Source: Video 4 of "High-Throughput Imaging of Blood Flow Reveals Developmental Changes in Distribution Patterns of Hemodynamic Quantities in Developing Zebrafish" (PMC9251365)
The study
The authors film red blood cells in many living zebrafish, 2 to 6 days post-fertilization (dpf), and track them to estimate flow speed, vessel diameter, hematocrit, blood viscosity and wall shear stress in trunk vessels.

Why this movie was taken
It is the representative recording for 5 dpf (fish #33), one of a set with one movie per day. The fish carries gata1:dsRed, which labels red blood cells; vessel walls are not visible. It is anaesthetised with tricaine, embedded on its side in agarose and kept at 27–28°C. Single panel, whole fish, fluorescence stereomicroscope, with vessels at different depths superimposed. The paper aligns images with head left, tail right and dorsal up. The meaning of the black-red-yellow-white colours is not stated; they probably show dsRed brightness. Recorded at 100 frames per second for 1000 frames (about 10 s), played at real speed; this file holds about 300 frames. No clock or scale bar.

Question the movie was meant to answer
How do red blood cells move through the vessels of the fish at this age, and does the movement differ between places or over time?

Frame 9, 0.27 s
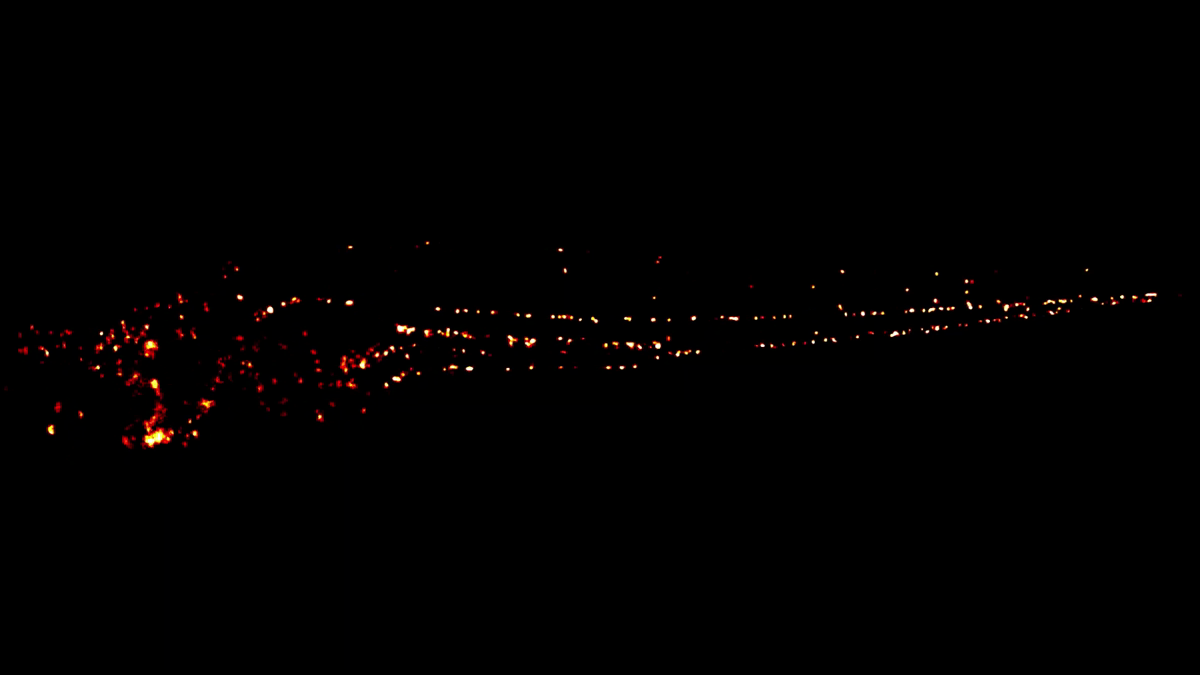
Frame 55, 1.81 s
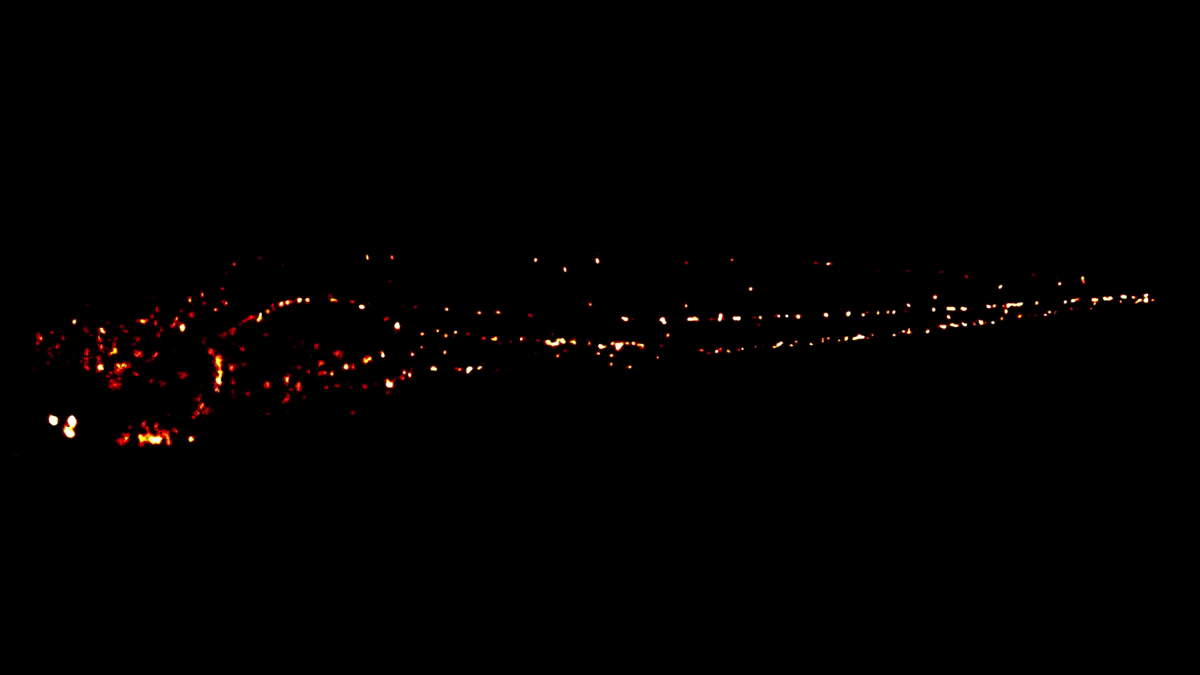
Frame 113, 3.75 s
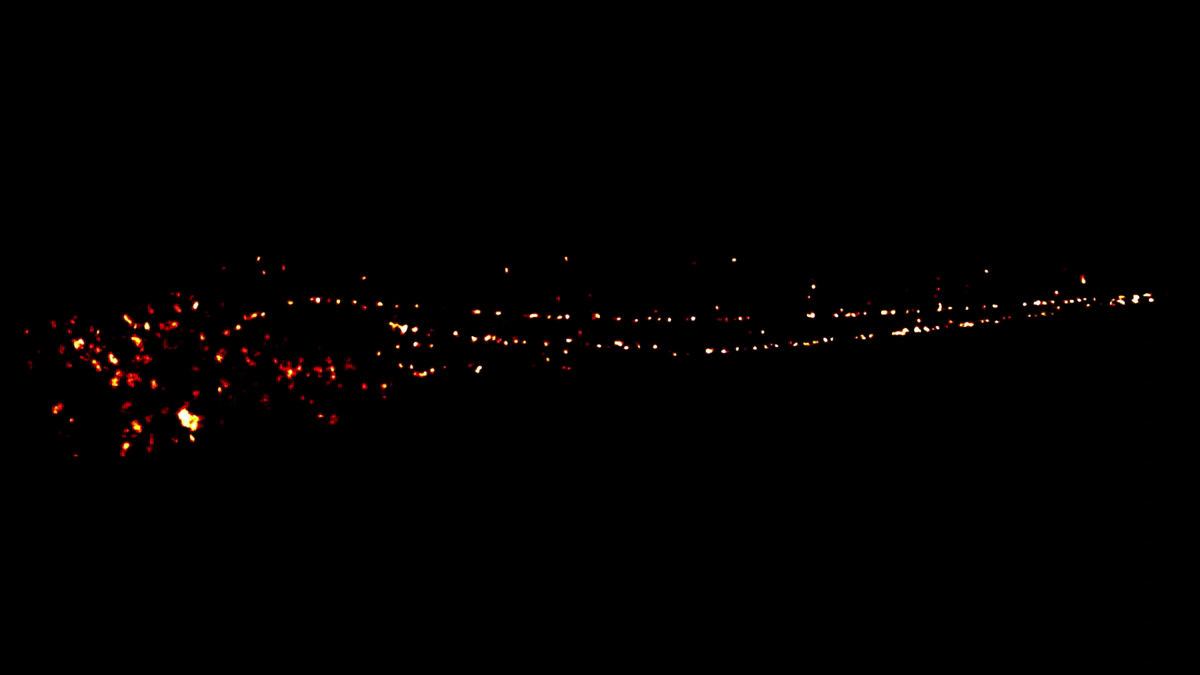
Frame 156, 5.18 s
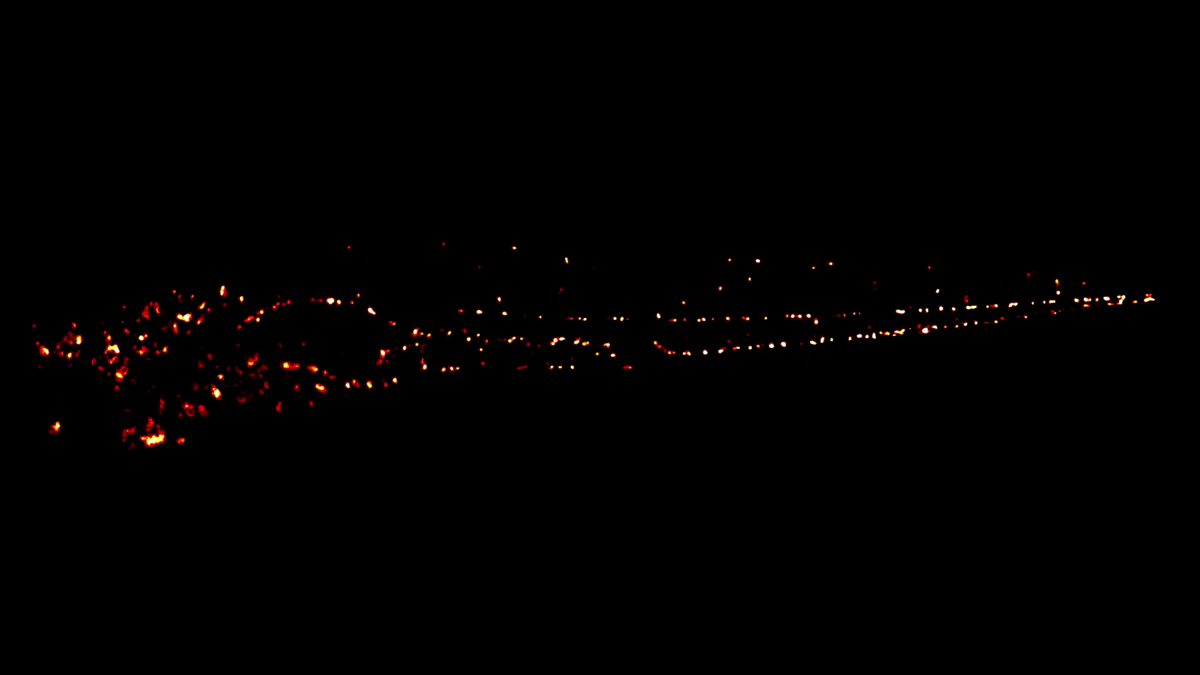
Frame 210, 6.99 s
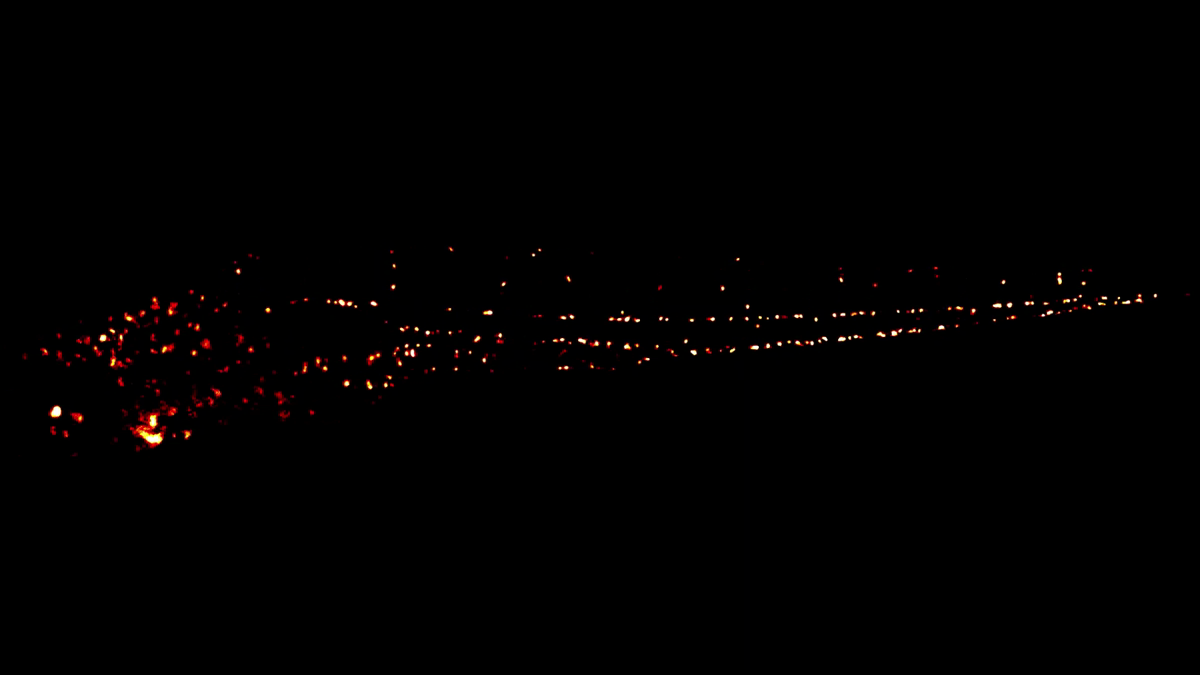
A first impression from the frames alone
A train of very full ventricular beats is followed by under-filled beats with no change in rhythm. Seen: in the kymograph the ventricular pool is very bright at about 3.0-3.3 s, then clearly dimmer at about 3.8 and 4.1 s, while beat spacing stays near 0.26 s. The fullest beats here and near 6.7 s follow dense packets descending the common cardinal vein. Inference: red cell load per beat tracks uneven venous supply, so hematocrit leaving the heart varies from beat to beat. Stroke volume could still be constant if plasma replaces the missing cells. Saturation and overlapping depths limit the measurement.

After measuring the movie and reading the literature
Red cell load varies from beat to beat
In one 5-day-old zebrafish the ventricle fills with clearly more red blood cells on some beats than on others while the rhythm stays steady, and how full it gets is partly foretold by how many cells were in the feeding vein about one beat earlier.

Two things stay untested, so they come first. Whether the uneven load leaves the heart is unknown: the arterial test was negative, but its positive control, aorta to aorta, failed as well. Whether chamber volume is constant is unknown, because heart walls are unlabelled.

What is seen is solid. Blood passes from the common cardinal vein through atrium, ventricle and bulbus, and a phase map separates the chambers. The ventricle beats at 3.89 Hz with scatter no larger than frame rounding. Beats at 3.04 and 3.28 s carry 1.20 and 1.34 times the mean signal; those at 3.81 and 4.05 s carry 0.86 and 0.81. The low run is two beats; 4.31 s is full again, and the emptiest beats are elsewhere. Frame sampling would give about 1% variation against 13.5% measured. Clipping is heaviest at full beats, so it shrinks the contrast.

Uneven venous supply is supported as a partial cause. Over 35 of 38 beats, vein brightness before filling predicts ventricular load (r=0.67, nearly half the variance), in both halves of the movie and without the noticed episodes; the window after does not. The best lag shortens from upper vein to lower vein to atrium, as travelling cells should give. Individual beats break the rule, such as frames 130 and 192. This is correlation in one fish. Of four other fish with a heart in view, all show load variation, but only one, at 4 dpf, repeats the one-beat lead beyond slow drift, and that is borderline in a second test.

Cell number, not chamber size, probably accounts for most of the change. The outline of the cell cloud differs 1.12-fold between emptiest and fullest beats; a simulated chamber of fixed size with changing cell number gives 1.075-1.10. This is inference.

Is it just chance in small numbers? A simple estimate said yes, but it ignored clipping. Simulated with clipping, random arrival gives 6-9% against 10.9% at the peak frame, falling short in four of five calibrations and tolerable in the fifth. The vein is also clumpier than chance. Clumped return is therefore favoured but not proven, since depth, blur and mixing can add variance.

The paper excludes this region and averages hematocrit over time. The nearest opened work tracks red cells in a wall-labelled heart without per-beat cell load in the passages read. What is new is a modest per-beat measurement. Unsaturated counts with labelled walls, and fish with fewer red cells, would decide it.

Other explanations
(1) Pure small-number sampling, cells arriving at random: about 25% as the full account of the SIZE; compatible with the vein-to-ventricle link, but rejected in 4 of 5 simulated calibrations. (2) Change in chamber filling or stroke volume as main cause: about 15%. For: hull correlates with load, r=0.60, observed hull ratio 1.12 slightly exceeds the 1.075-1.10 of a fixed chamber. Against: most of it is expected without any size change. (3) Rotation or focus: about 5%; no centroid relation, and not foretold by the vein one beat earlier. Focus was not measured directly. (4) Frame sampling or display: about 2%; CV 0.004-0.013. (5) Arrhythmia or mechanical alternans: about 2%; steady intervals, no negative lag-1 correlation. (6) Vein light spilling onto the heart: about 1%; zero-lag correlation about zero.

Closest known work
Nearest opened: PMC8284633 (passages): same labels of red cells plus labelled myocardium in the 3-5 dpf heart at 200 volumes/s; says random cell motion breaks the periodicity that gating needs. Same: cells differ between beats. Differs: tracks velocity; no cell number per beat or venous predictor in passages read. PMC10060984 (passages): injection upstream of the heart at 48 hpf enlarges the atrium; an imposed volume load, not natural cell load. PMC3790852 (passages): RBC velocimetry averaged over cardiac phase. PMC9598615 (passages): counts cells in the dorsal aorta; no per-beat heart load in passages read. PMC10721208 (passages): models fluctuating RBC and plasma flow in trunk vessels. PMC9251365 (source): aortic pulse and sporadic ISV flow. Not opened: PMC11480766, PMC6750893 (uneven hematocrit in networks; abstract openings only). What is left as new: a per-beat measure of ventricular red cell load, tied to the vein one beat before, in one fish with one weaker repeat.

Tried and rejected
Withdrawn: the claim that random sampling of about 63 cells (CV 0.126) matches the data; it ignored clipping, and a clipped simulation gives 0.060-0.091. Downstream transfer: bulbus r=0.45 (p=0.13), aorta r -0.1 to 0.41 (p 0.15-0.99); bulbus to aorta p=0.20 and 0.62; positive control aorta to aorta failed: uninformative. First vein-ventricle null (maximum over all lags) gave p=0.07-0.10; its shifts can realign with the true signal inside the wide lag window, so fixed-lag circular shifts and phase randomisation were used. Two-full-then-two-low pattern: shuffle p=0.01, but chosen after seeing the movie; lag-1 autocorrelation p=0.08. Beat at frame 192 is a counterexample: high vein signal (124) but load 0.92; frame 130 is another, vein 64 but load 1.20. Trunk and eye signals do not track load. Low-hematocrit fish could not be tested: Video 11 shows only the trunk. Cannot be run here: unsaturated 100 fps counts, labelled walls.

